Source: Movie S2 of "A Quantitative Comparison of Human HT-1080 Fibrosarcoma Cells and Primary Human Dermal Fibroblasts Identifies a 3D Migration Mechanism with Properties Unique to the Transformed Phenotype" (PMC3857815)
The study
The authors compare shape, adhesion and movement of HT-1080 human fibrosarcoma cells and primary human dermal fibroblasts (hDFs), using peptide-coated surfaces and a defined 3D hydrogel.

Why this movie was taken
It is the close-up example of the primary, non-tumour cell type. One untreated hDF is embedded in "synthetic ECM" (label s-ECM): a poly(ethylene glycol) gel with crosslinks that matrix metalloproteinases can cut and RGD peptide for adhesion (shear modulus 220 Pa, 1000 µM CRGDS). The mesh is tens of nanometres. The gel was swollen overnight before imaging. Single greyscale panel, apparently transmitted light; no fluorescent marker is mentioned. No image processing was applied. It is not stated whether this is a single plane or a projection. 12 frames; the printed clock (Hr:Min) runs from 00:00 to 02:45, which fits 15 min per frame, although the caption says 10 min. Scale bar (white line, top left) 25 µm.

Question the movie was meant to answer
Does a single fibroblast in this 3D matrix change shape or position over time, and if so, how do its ends and cell body behave?

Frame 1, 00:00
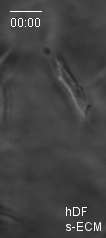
A single primary dermal fibroblast sits inside a gel whose mesh, tens of nanometres wide, is far too fine for the cell body to squeeze through. To advance, such a cell normally extends thin actin-based protrusions, grips the RGD peptides through integrins, pulls with actomyosin, and uses matrix metalloproteinases to cut the crosslinks and open a path. At 220 Pa the gel is soft enough that traction could also deform it. The movie asks how these activities combine: whether one end leads, whether the body follows, and whether the rear lets go.

At the start the fibroblast is already spread and polarised along one axis. Its spindle-shaped body is roughly 50 µm long and about 10 µm wide, so during the overnight culture it has probably gained adhesion and cleared some space by proteolysis. One end tapers into faint, fine processes that reach perhaps 15 µm further into the gel, with a small knob on the flank nearby, possibly a short side protrusion. The opposite end is narrow and shows no comparable extension. The fine processes make that end a candidate leading edge, but they could equally be trailing retraction fibres, and one frame cannot show direction. Adhesions, protease activity and gel strain are not labelled here.

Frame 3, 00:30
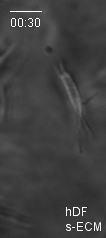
Over 30 minutes the fibroblast has built protrusions at the tapered end, while its body has not clearly advanced. One fine process there still reaches about as far as before. A second, already present at 00:15, now runs beside it to a tip some 12 µm beyond the earlier limit. The flank knob has lengthened since 00:15 into a thin side branch about 13 µm long. Outward growth makes retraction fibres an unlikely explanation for these new processes, although a process drifting into focus could exaggerate the gain. Actin polymerisation probably drives the extension, with integrin grip and local proteolysis letting thin processes probe a mesh that still blocks the body.

At the opposite end, the cell first drew back: by 00:15 its taper had withdrawn by roughly 9 µm to a blunt shoulder, probably by actomyosin contraction after weak adhesions let go, though a tilt out of focus could contribute. By 00:30 two short strands about 11 µm long stand out from that shoulder. Because they were absent at 00:15, they look more like new protrusions than tethers left by a retreating rear. The thick body now spans only about 35 µm, and neither end can yet be called the rear.

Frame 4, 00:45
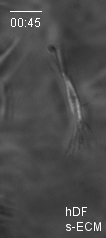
The fibroblast now extends protrusions from both ends. One of the two short strands beyond the blunt shoulder has become a straight process about 22 µm long, a gain of roughly 12 µm in 15 min, so that end is actively protruding. Its tip meets a dark spot that previously lay apart from the cell. Whether that spot is a particle or part of the cell is unclear, and a process coming into focus could exaggerate the gain.

At the other end, two main processes have given way to a splayed fan of four or five, reaching about as far as before, while the flank branch has largely disappeared. This turnover suggests that the cell tests several paths, probably by actin polymerisation and integrin grip, and keeps only some. The body has become slimmer, its fan-side end perhaps 5 µm further on, consistent with stretching between opposing anchors. Neither end yet clearly leads.

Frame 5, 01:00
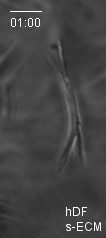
The fibroblast has consolidated its fan of fine probes into a fork of two thicker arms, roughly 30 and 23 µm long, the longer one reaching about 12 µm past the old limit. Probably the processes with the firmest integrin grip were reinforced with actin and filled with cytoplasm, while the others were withdrawn or merged. The thick body now extends to the fork, about 10 µm further on, but its opposite shoulder has stayed put. The cell is therefore stretching toward the fork, with no sign yet of rear release. Its lower contrast suggests that it is thinner or flatter, though a focus shift could contribute.

At the other end, the straight process has grown about 5 µm past the dark spot, which makes the spot more likely a separate particle than a cell tip. The second strand is now a clear side branch about 20 µm long. Both ends remain extended, so the cell spans just over 100 µm, with the stronger advance at the fork.

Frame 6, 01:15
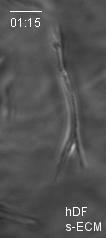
The fibroblast is elongating at both ends at once, stretching between opposing protrusions rather than travelling. Its span has grown from just over 100 µm to about 120 µm, with no rear release. At the forked end, the longer arm has advanced about 7 µm while the shorter has barely moved. The crotch has shifted a similar distance outward, so cytoplasm has probably filled the arm bases, or the arms have zipped together there, widening the track opened by the processes.

At the opposite end, the straight process now reaches about 11 µm further, well past the dark spot, while the 20 µm side branch is no longer visible. It was probably withdrawn or merged into the main process, though it could have left focus. The body's shoulder there has also edged outward by perhaps 4 µm, which weakens the earlier impression that the fork was advancing more strongly. Both ends appear to favour one path after probing several, probably through integrin-supported actin growth and local proteolysis.

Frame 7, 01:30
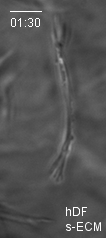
The fibroblast no longer shows its fork: only one arm can still be followed sharply. The shorter arm, roughly 20 µm long, has dropped from view, leaving a small knob on the flank near its former base. Its adhesions may have released and actomyosin pulled it back. However, a blurred streak now runs outward from that knob for about 30 µm, so the arm may instead have swung round and tilted out of the focal plane, or another out-of-focus cell may lie there. Local detachment is therefore possible, not shown. The surviving arm is now the continuation of the body and splays into several short processes, although its reach has barely increased.

At the opposite end, the straight process has split into a fan of two or three processes beyond the dark spot, with a net gain of about 7 µm. This corrects the last note's view that this end had settled on one path. The thin stalk behind the fan has become thicker and granular over roughly 15 µm, so cytoplasm has probably entered it. Meanwhile the mid-body has slimmed, and the cell spans about 130 µm: it is redistributing its contents between two extended ends, without whole-cell release.

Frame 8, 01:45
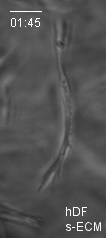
The fibroblast is shifting its contents away from the dark-spot end and toward the formerly forked end, the first real hint of one direction. The granular cytoplasm that had entered the stalk behind the spot has drained back by roughly 20 µm, leaving a thin, smooth strand, and the mid-body has thickened again. That filling was therefore transient, not a lasting commitment to that end. Actomyosin contraction probably squeezed the cytoplasm back. The fan beyond the spot is blurred and perhaps slightly shorter, but the strand still connects to it, so this end seems to remain anchored.

At the opposite end, the splayed short processes have given way to one dominant, tapered spike reaching about 15 µm further at a slight angle, with a faint shorter neighbour. The body's flank shoulder has also moved about 6 µm that way. Winning adhesions there probably support actin growth, local proteolysis and pulling. Full rear release has still not occurred.

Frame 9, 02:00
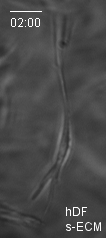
The fibroblast is now moving its body, not just its protrusions, toward the formerly forked end. The back of the thick, granular body has moved roughly 25–30 µm in 15 min, leaving a thin, smooth strand where the mid-body lay. The front of the body has advanced less, perhaps 10–15 µm, so the cytoplasm is bunching up. Actomyosin contraction behind the body, or pulling from front adhesions, probably drives this, carrying the contents down a path already opened by the earlier processes and proteolysis. The nucleus, not resolved here, probably moves too.

Ahead, the dominant spike has gained about 9 µm, and its faint neighbour has become a fine process reaching about 25 µm further, so probing continues during the pull. Behind, the fan is clearer and reaches slightly further past the dark spot, which weakens the suggestion that it was shortening, though focus could contribute. The strand still connects it to the body: the body moves while the rear stays attached, and the cell now spans about 150 µm.

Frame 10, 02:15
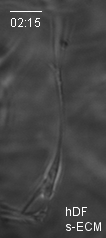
The fibroblast continues to haul its body toward the leading spike. The back of the thick, granular region has moved about another 30 µm and its front roughly 15–20 µm, so the contents are now packed into a shorter wedge, widest at the front. A second step of this size makes directed translocation much more convincing than the earlier back-and-forth of cytoplasm. The long strand behind has straightened and shifted sideways by several micrometres, suggesting that it is under tension, probably from actomyosin pulling against a rear anchor.

That anchor may be weakening: near the dark spot the strand has become thicker and beaded, with a short side spur, while its link to the processes beyond has faded. This could be early tail retraction, but focus could also explain the fading, and release is not yet clear.

Ahead, the spike has gained about 12 µm and meets a neighbouring structure, probably another cell because its tip has been extending and shortening. The fine second process seen at 02:00 can no longer be followed on its own. A splayed tuft, continuous with the neighbour, now lies where its tip had been, so part of that tuft may belong to our cell. Contact, or simply overlap in depth, cannot be distinguished.

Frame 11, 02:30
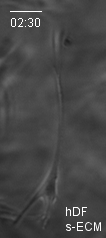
The fibroblast's body has slowed, and its front is forking again. The front of the thick region has advanced only a few micrometres, while its back has drawn in by about 10 µm, well short of the two previous steps. The contents now sit as a compact wedge at the base of two arms. The spike has thickened and gained about 10 µm, passing the neighbouring structure's former edge. A second arm, about 24 µm long, runs from the wedge along the path probed by the fine process at 02:00. The smooth, concave margin between the arms is typical of a cell edge under actomyosin tension between two adhesion sites.

The neighbour's projection beyond the spike has mostly faded. It may have withdrawn after contact, but part of it may really have been the new arm's tip, which would reduce the apparent gain.

Behind, the strand's beads and side spur have smoothed away, and the processes past the dark spot look about 10 µm shorter. Between the two, the strand can hardly be traced over roughly 10 µm, whereas at 02:00 it was continuous. The tail may therefore have begun to part or withdraw from its far anchor, although a stretch tilting out of focus would look the same. The rest of the strand remains extended.

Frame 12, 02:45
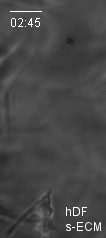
The fibroblast has released its rear, completing the step missing so far. The long strand and the fan beyond the dark spot, together just over 100 µm, have gone within 15 min, leaving a pointed stub a few micrometres long behind the body. Focus loss is unlikely: the dark spot stays sharp, and the strand is missing right up to the body. The spot's persistence also makes it very unlikely to be part of the cell. The rear adhesions probably failed under actomyosin tension, perhaps starting where the strand had already faded, and the strand then recoiled. Fibroblasts elsewhere are described as retracting a narrow tail irregularly and abruptly (PMC10881163). The release itself fell between frames and a break in the strand remains possible. The spot shifted only about 2 µm meanwhile, so no sudden gel recoil shows there.

The body is now compact and irregularly outlined, consistent with absorbing retracted membrane and cytoplasm. Both front arms persist: the spike has gained about 10 µm, the crotch has moved forward similarly, and the other arm reaches the frame edge. The cell has therefore translocated by a stepwise cycle: probing, choosing an end, hauling the body, then abrupt tail release.

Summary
A fibroblast in this gel cannot squeeze its body through the mesh. Such cells normally advance by actin-driven protrusion, integrin grip, actomyosin pulling and matrix metalloproteinase cutting, none of which is labelled here. In the first 15 minutes one end drew back by about 9 µm, then sent out new strands. Up to 01:30 the spindle-shaped cell extended and replaced fine processes at both ends. It stretched to about 130 µm without choosing a direction. Around 01:00 one end consolidated into a fork; by 01:30 one arm had dropped from view, withdrawn or tilted out of focus, while the other end regrew a fan and briefly took in granular cytoplasm. By 01:45 that cytoplasm had drained back, and a dominant spike grew at the formerly forked end. From 01:45 to 02:15 the thick body moved toward the spike in two steps, its back advancing roughly 30 µm each time, while a long, thin strand still trailed behind. At 02:30 the front forked again, and the strand's link to the far fan had nearly faded. By 02:45 the strand and fan, together just over 100 µm long, had disappeared, leaving a compact body and a short stub.

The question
The movie answers this clearly for this one cell: it changed both shape and position. Comparing 00:00 with 02:45, its thick body moved about 100 µm in 165 minutes, even though processes stayed extended at both ends from 00:30 to 02:15. The ends behaved as competing probes (01:00, 01:30), then differed: one led while the other became a stretched tail (02:15) and let go (02:45). The body first elongated, then was hauled forward in a burst.

The mechanism is answered only partly. Adhesion, force and proteolysis are unseen, release fell between frames, and the final body overlaps a neighbour and leaves the field. One cell cannot show what is typical.

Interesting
First, cytoplasm entered the future tail at 01:30 before flowing to the other end. Direction may therefore be set by a reversible contest in contractility or adhesion. I am fairly sure of the reversal, but not of its cause. Imaging the nucleus, myosin and a RhoA reporter every minute, then inhibiting myosin locally, would test it.

Second, the dark spot shifted about 20 µm over the movie, mostly sideways to the cell and by 1–3 µm in most intervals, including about 2 µm when the tail vanished. In stretchable fibre matrices, tail adhesion failure can make the matrix recoil and sling the cell forward (PMC6414652). No such jump shows here, though recoil could have been small or already over. The drift itself may be a loose particle, slow gel movement or stage drift; confidence is low. Embedded fluorescent beads, tracked before and after tail release, would separate these.

Third, a neighbour, probably another cell, met the spike around 02:15, then its projection faded as our cell forked. This could be contact inhibition of locomotion, in which colliding cells collapse their protrusions (PMC4509518), or mere overlap in depth. The neighbour had already shortened by about 9 µm between 01:30 and 01:45, before any contact, so withdrawal needs no collision. Confidence is low. Confocal imaging of differently labelled cells, with cadherin or Eph signalling perturbed, would tell.

